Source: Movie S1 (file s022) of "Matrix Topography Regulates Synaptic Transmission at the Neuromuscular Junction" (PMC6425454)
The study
The authors grow mouse myotubes, from primary myoblasts or the C2C12 line, on Matrigel-coated poly(urethane acrylate) substrates that are flat or carry parallel grooves 200 or 1600 nm wide. Mouse neural stem cells are plated on top in coculture; control cultures have none. Myotube movement is filmed around addition of glutamate (excitatory neurotransmitter) or curare (acetylcholine receptor blocker).

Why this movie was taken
It belongs to the functional test of these cultures. It is a single-panel view from an inverted microscope with a colour camera; no fluorescent marker is described, so the colour reports no molecule. Recording is stated as 30 fps; many frames in the file are repeats. A small clock is printed at top right; no scale bar is visible. The file has no descriptive caption: cell type, groove width, drug, addition time and presence of neural cells are not certain. File order suggests, weakly, a C2C12 control without neural stem cells, given glutamate, on a grooved substrate.

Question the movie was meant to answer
Do the myotubes move, where and how often, and does the movement change during the recording?

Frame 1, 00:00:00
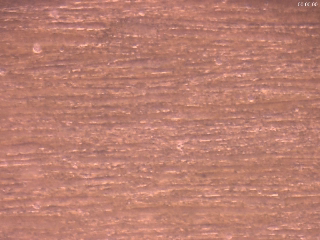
The myotubes form a dense sheet of long fibres running almost all in one direction, as expected if myoblasts lined up along grooves before fusing end to end. That supports a grooved substrate, although the grooves themselves cannot be resolved. Contrast here comes from refraction at cell edges, so the fine streaks mark fibre borders and surface relief, not any molecule. A few rounded, refractile bodies on the sheet are probably loose or dying cells; nothing identifies a neural cell.

In a mature myotube, depolarisation of the membrane triggers calcium release from the sarcoplasmic reticulum, and calcium lets myosin pull on actin, shortening the fibre. The trigger can be acetylcholine from a motor neuron acting on the fibre's receptors, or the myotube's own spontaneous activity. Glutamate would be expected to work mainly by exciting neurons that then release acetylcholine, and curare blocks that last step. A culture without neurons should therefore respond little to glutamate, and any twitching would more likely be intrinsic.

A single frame cannot show whether fibres are contracting. The sheet is intact and largely confluent, with no obvious torn or retracted fibres, so it gives a structural baseline against which any shortening along the fibre axis can be judged.

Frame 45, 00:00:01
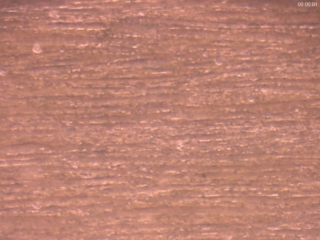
The myotubes stay mechanically quiet over this first second. Fibre borders, the branched refractile feature in the middle of the sheet and the loose rounded bodies all hold their positions, with no shortening along the fibre axis and no tugging on neighbours. The slight softening of fine texture affects the whole field and looks like video compression, so it is not evidence of fibres thickening or lifting.

In such a tightly packed sheet, a strong contraction in one fibre would be expected to drag the material attached to it, so sustained or coordinated shortening is unlikely here. A weak twitch, or one that relaxed within a fraction of a second, could still be missed. The quiet fits fibres that are not being driven by neurons and are not firing on their own at this moment, but immature contractile machinery would look the same. One second is too short to tell these apart, or to judge any drug effect.

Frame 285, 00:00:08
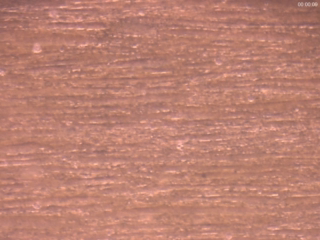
One myotube is already twitching, although the sheet around it looks still. It lies in the upper half of the sheet, just below the obliquely running fibres right of centre, and along more than half the field its surface marks shift back and forth together, about two and a half times a second. Each shift is tiny, roughly a thousandth of the field width, so it is hard to see by eye. The movement follows the line of a fibre and spares its neighbours, which suits repeated calcium release and cross-bridge cycling in one cell and not flicker of the image.

Only about five new images arrive each second, barely two per cycle. The true rate could be higher, and the apparent waxing and waning over several seconds need not be a change in strength. In C2C12 cultures a few myotubes contract without any stimulation [PMC3534077], so intrinsic firing is a likely cause; an unseen neuron cannot be excluded. The other fibres hold their positions, so there is no contracture.

A small particle drifts obliquely across the lower right, by about 2–3% of the field width per second, so the medium above the fibres is moving slowly. It does not pull on them.

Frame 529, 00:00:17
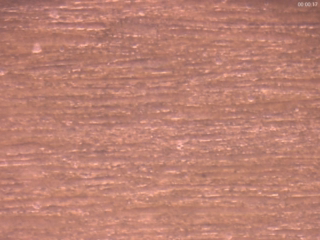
The twitching myotube below the oblique fibres keeps beating through 17 seconds, still at about two and a half shifts per second as sampled, while the rest of the sheet stays at one length. Marks along it move together, so the fibre probably contracts as one electrical unit: an action potential spreads along its membrane and releases calcium along its length almost at once. Fibres beside it hardly move, so the activity is not visibly passed to the neighbours and their attachment to the substrate absorbs the small pull.

Such a regular rhythm suits a membrane that drifts back to threshold after every action potential, as in cultured myotubes that fire spontaneously without neurons [PMC5095645]. A neuron firing steadily would look the same. Whether glutamate has been added is not shown, so the beating cannot be read as a drug response.

The rounded body above the oblique fibres slowly changes its rim, and a small body near the left edge creeps across the fibres. Both are probably loose cells or debris shifting on the sheet, because the fibres beneath them stay in place.

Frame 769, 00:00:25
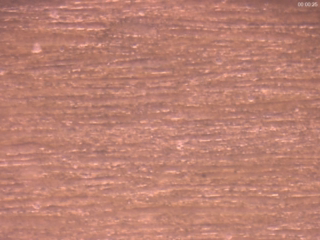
The same single myotube goes on twitching between 17 and 25 seconds, at an unchanged apparent rate, and no second fibre joins it. Fibres elsewhere keep their spacing along and across the main axis, so there is no contracture, slow pull or spread of activity through the sheet. Steady beating for this long means that the fibre has assembled working sarcomeres and re-accumulates calcium in its sarcoplasmic reticulum between beats.

That makes a general block of contraction, or uniformly immature fibres, a poor explanation for the stillness of the others. They may not reach threshold by themselves, may be less mature, or may be held too firmly by their attachments for weak shortening to show. The small loose body near the left edge continues to creep slowly over fibres that do not move, so it is not being carried by contraction.

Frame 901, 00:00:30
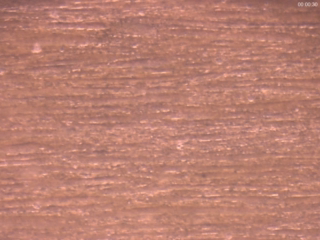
The beating myotube below the oblique fibres is still active as the recording nears 30 seconds, and the remaining fibres are still at rest. The shifts look smaller in the last second or two, but they have faded and returned before, as expected when the camera takes barely two images per beat, so this need not be a weakening contraction. At lower right, two dark specks and the broken fibre border keep their spacing, so the activity has not reached that part of the sheet.

Half a minute of one fibre beating among quiet neighbours looks more like a local pacemaker in that fibre than like a network of neurons driving many fibres at once. Known work places glutamate receptors on motor neurons and not on myotubes [PMC4672046], so if the drug had already arrived, widespread driven twitching would need neurons. Neither the drug's arrival nor a neuron is visible here.

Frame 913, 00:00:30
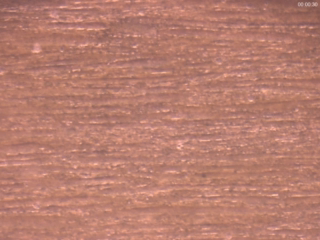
The sheet shows no new movement over this fraction of a second, and the beating fibre below the oblique fibres cannot be judged from so short an interval, which holds only two or three new images. The branched feature and the dark speck beside it keep their positions.

Light over the whole field has begun to fall slightly and smoothly. A fibre that shortened would move its borders and would not darken its neighbours, so this is not a muscle response. The quiet of most fibres remains unexplained, but the earlier beating shows that at least one fibre in this culture is excitable and able to contract.

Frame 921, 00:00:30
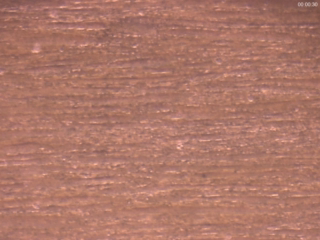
No fibre at lower right changes length while the field dims by about 6% between two successive new images. The dark specks, the small bright body and the broken border keep their spacing. The dimming reaches fibres and loose bodies alike, so it reports less light reaching the culture and not a change in calcium or tension.

A twitch of the size seen earlier in the beating fibre would be hard to tell from the shading change, so its rhythm cannot be followed here. Nothing larger starts in the rest of the sheet.

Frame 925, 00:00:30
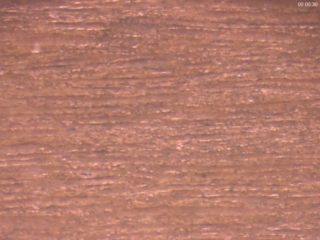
In the upper left of the sheet the slanted fibre keeps its crossing points and angle, so no visible shortening happens there as part of the lost light returns. The change spans the field and does not report a change in the cells.

Light that falls and recovers within tenths of a second fits something passing briefly between lamp and culture. The known beating fibre probably continues, since nothing should stop its pacemaker in this time, but movement that small cannot be separated from the changing shading.

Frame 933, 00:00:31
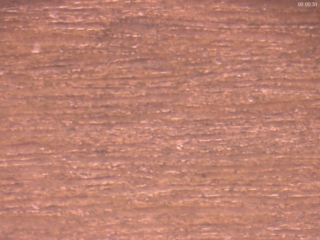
The light returns to its earlier level and the fibres at lower right are where they were, with the dark specks and broken border keeping their spacing. The culture has not been displaced under the objective, and no contracture or slow pull has begun there.

The brief loss of light therefore left no lasting mechanical effect so far. Firm attachment keeps most fibres at one length; the weak rhythm of the beating fibre is below what can be read while the light is changing.

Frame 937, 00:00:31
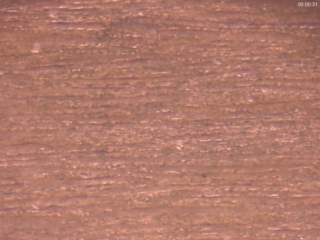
The left side of the sheet stays at one length while the light falls again, by about 5%. The pale body, the small body beside it and the border segments below keep their spacing, apart from slight shifts of bright rims that come with the new lighting. Fibres entering contracture would move their borders by different amounts in different places, and they do not.

A second dip so soon after the first suggests an object moving above the dish. Someone bringing a pipette or hand close is a reasonable guess, but no object, droplet or drug is visible.

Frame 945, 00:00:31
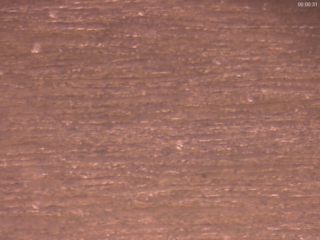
Light falls further, to about 15% below its earlier level, and the upper left darkens more than the lower right. This uneven darkening looks like a shadow crossing the culture, and not like compression or a change in the fibres. The pale body's rim shifts slightly because light now strikes it from a different angle, while the fibre borders show no consistent shortening.

The shadow supports the guess that someone is handling the dish. It cannot show whether anything was added. The fibres make no large response, but small twitches, including those of the beating fibre, cannot be measured in this light.

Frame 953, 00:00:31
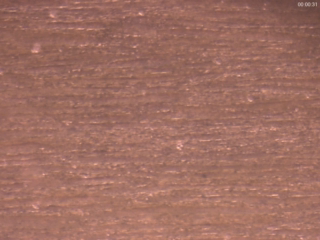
The shadow persists at nearly the same depth, and the sheet under it holds its length. The small body beside the pale body loses contrast as the light changes; with the light coming from an altered direction, this need not mean that it flattened or detached. Border segments between the bodies neither draw together nor slide past one another.

Nothing suggests a strong activation of the upper-left fibres. Weak contraction would be hidden, so the interval neither supports nor weakens the earlier evidence for a single spontaneously beating fibre.

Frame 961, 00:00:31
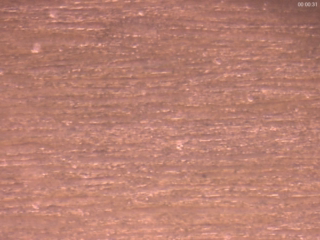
The shadow lifts quickly and the fibres below it are in their former places. In the lower middle of the sheet, the lens-shaped area below the branched feature keeps its length and width, so the fibres bordering it have not shortened visibly. Whether this area is a gap or a single cell cannot be told.

Light returns first toward the lower right, which fits an object moving away across the light path. If the dish was being handled, no fibre has yet responded with a lasting contraction; a drug would need time to mix and reach the cells.

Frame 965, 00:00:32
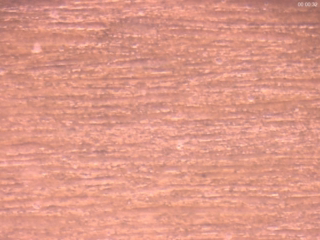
The field becomes about 20% brighter than it was before the shadow, and the sheet still shows no shortening. On the right side, the dark specks and broken border keep their spacing. The brightening is nearly even over fibres and bodies, unlike the shadow, so it is probably the camera's exposure still compensating after the shadow has gone. The rims of rounded bodies lose contrast in place.

The fibres therefore show no visible mechanical reaction to whatever cast the shadow. That does not exclude drug addition, because most fibres would be expected to stay quiet if no neuron drives them.

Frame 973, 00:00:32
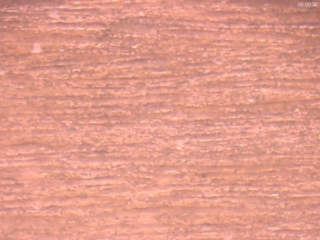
The sheet holds its length while the excess brightness persists. At lower right, the dark speck, paired border segments and broken border keep their spacing, so fibres there have neither shortened nor relaxed from a shortened state.

The evenness of the bright phase continues to suggest exposure compensation after a shadow. A chemical stimulus reaching muscle through neurons would be expected to appear as twitching of individual fibres, not as a uniform change. None is visible, although movement as small as that of the earlier beating fibre would be masked.

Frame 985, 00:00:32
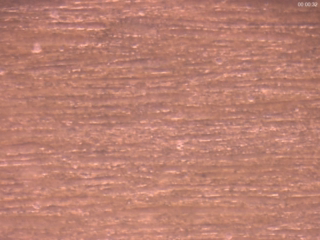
The light drops abruptly to its level before the disturbance, and the sheet is found where it was, without a shift of the whole culture and without a new contracture. Rims regain their contrast, so the bodies had not lysed. The one visible change is the small body beside the pale body, whose rim now sits slightly to one side of its earlier place, as if a loosely attached cell or fragment had rocked.

A moving shadow followed by exposure overshoot is what a hand or pipette above the dish would produce, and other clips of this study also dim at about 30 seconds on their clocks. Drug addition at about this time is therefore probable, though the drug and the delivery itself are not seen. No immediate contraction follows, which suits muscle with few or no working neural inputs but also a drug that has not yet reached the fibres.

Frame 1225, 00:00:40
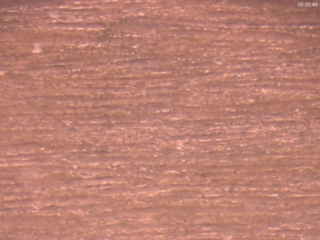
The myotube below the oblique fibres is still beating after the shadow, between 32 and 40 seconds, and no other fibre has joined it. Its apparent rhythm has shifted slightly, by about 0.1 beat per second, but with barely two images per beat it cannot be told whether it sped up or slowed down. Because the fibre was already twitching long before the shadow, its activity was not started by whatever happened then.

The rest of the sheet remains at one length. If glutamate was delivered during the shadow, which is only probable, eight seconds have brought no widespread twitching, as expected where few neurons link the drug to the muscle. If curare was delivered, a beat that continues would suggest that this fibre does not need acetylcholine. The small body at the left edge creeps on at its earlier slow pace, so there is no sign of a lasting surge of fluid.

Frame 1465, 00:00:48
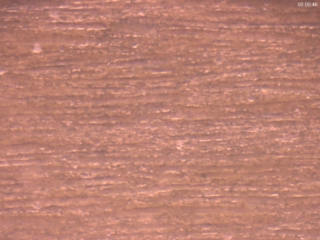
The single beating myotube continues between 40 and 48 seconds, and fibres elsewhere still do not contract. Its shifts look smaller than before, but sampling so close to two images per beat can produce this, so fatigue cannot be claimed. The slanted fibre and border segments in the upper left keep their spacing.

The small body beside the pale body gradually returns toward its earlier place and rim contrast. It probably rocked during the disturbance and is settling back. The rounded body above the oblique fibres continues to change its rim slowly and the body near the left edge still creeps, so loose material moves over a sheet that holds still.

About sixteen seconds after the light returned, any added drug has not recruited visible new fibres. Most fibres are probably below threshold or held too firmly to shorten.

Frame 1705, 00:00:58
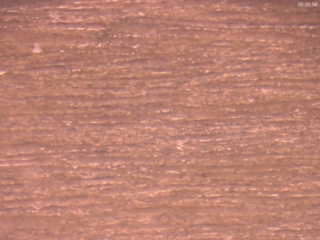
A second myotube starts to twitch, at about 50–51 seconds on the printed clock. At lower right, near the edge of the view, a patch of the sheet first deforms within a fraction of a second. About half a second later a fibre just below the branched feature shifts and then moves rhythmically, about one and a half times a second. Marks on either side of the point below the branched feature appear to move toward each other, which fits fibre shortening. The movement follows one narrow line, so a single long fibre or a closely coupled pair is probably involved. The upper fibre keeps its own faster beat, so the two do not share a pacemaker.

Before this the lower fibre was silent throughout. Its start comes about 18 seconds after the shadow, so a drug effect is possible. A pull or injury at the edge patch could also have depolarised the fibre, and spontaneous firing could have begun by chance. One fibre starting once cannot separate these. The initial shift is partly kept between beats, so the fibre may hold some lasting tension or have slipped at one end.

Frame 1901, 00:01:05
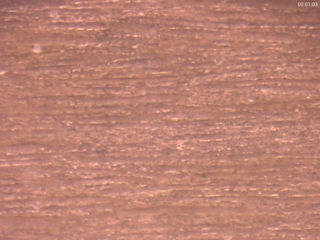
Two myotubes beat independently up to the end, at 1 minute 3 seconds on the printed clock. The lower fibre, below the branched feature, twitches about 1.4 times a second, slightly slower and somewhat larger than when it began, and weak movement can be followed along much of the field's width. The upper fibre, below the oblique fibres, keeps its faster rhythm of about two and a half per second as sampled. Different rhythms mean that excitation does not pass effectively from one fibre to the other.

The slowing and growth of the lower beat would fit a fibre that refills its calcium store more completely between beats, but this is a guess. The deformed patch near the right edge has recovered only in part. All other fibres hold their length, so activity remains sparse: the culture contains working contractile fibres, but most are not excited or cannot move visibly against their attachments. Whether a drug recruited the second fibre remains open.

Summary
Myotubes shorten when membrane depolarisation releases calcium from the sarcoplasmic reticulum and myosin pulls on actin. The trigger may be acetylcholine from a neuron or the fibre's own spontaneous activity; glutamate would be expected to act mainly through neurons [PMC4672046]. Here, long fibres form a dense, aligned sheet, which suits guidance by grooves, although none are resolved. Most hold one length from 00:00:00 to 00:01:03 on the printed clock, but two fibres twitch with movements of about a thousandth of the field width. The first, below the oblique fibres in the upper half, beats from the opening seconds to the end, so it is probably spontaneous, as some C2C12 myotubes are [PMC3534077]. At 30–32 seconds an uneven shadow crosses the field, followed by overexposure and return to normal. Someone handling the dish, probably to add a drug, is likely; no contraction follows at once. At 50–51 seconds a patch near the right edge deforms and a second fibre, below the branched feature, begins to beat about 1.4 times a second until the end. Its late start could be a drug effect, a response to the deformation, or chance spontaneous firing. Small loose bodies and a floating particle drift slowly, but the fibres beneath them stay in place.

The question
The myotubes do move, but sparsely and very slightly. One fibre in the upper half beats about 2.5 times a second as sampled; with only about five new images per second, its true rate could be higher and its apparent strength is unreliable. It is already active before the shadow at 30 seconds and continues afterwards; any change in its rate is small. A second fibre, silent for the first 50 seconds, starts after a sudden local deformation and beats at about 1.4 per second. So movement does change during the recording, from one active fibre to two, about 18 seconds after the light returned to normal. There is no sheet-wide contraction or contracture. During the shadow, movements this small cannot be measured. The drug, its exact timing and the presence of neurons are unknown, so the second fibre's start cannot be assigned to glutamate or called a failure of curare.

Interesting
1. The two active fibres beat at different rates among still neighbours. Each may have its own membrane pacemaker, or separate neurons may drive them. The different rhythms are clear; the source is not. Faster imaging with calcium or voltage indicators, then curare and tetrodotoxin, would separate intrinsic firing from synaptic drive.

2. The lower fibre starts just after a patch near the right edge deforms. A pull or small tear could have stretched and depolarised it, or the deformation could be its first strong contraction. The order is fairly certain, with about half a second between them; the cause is a guess. A wider view, local stretch with a micropipette and blockers of stretch-activated channels would test this.

3. Most fibres stay still although two can contract. They could be electrically silent, less mature, or held nearly isometric by adhesion. Confidence in the stillness is high, in the reason low. Electrical or caffeine stimulation with traction force measurement and α-actinin staining would distinguish missing excitation, immature machinery and mechanical restraint.

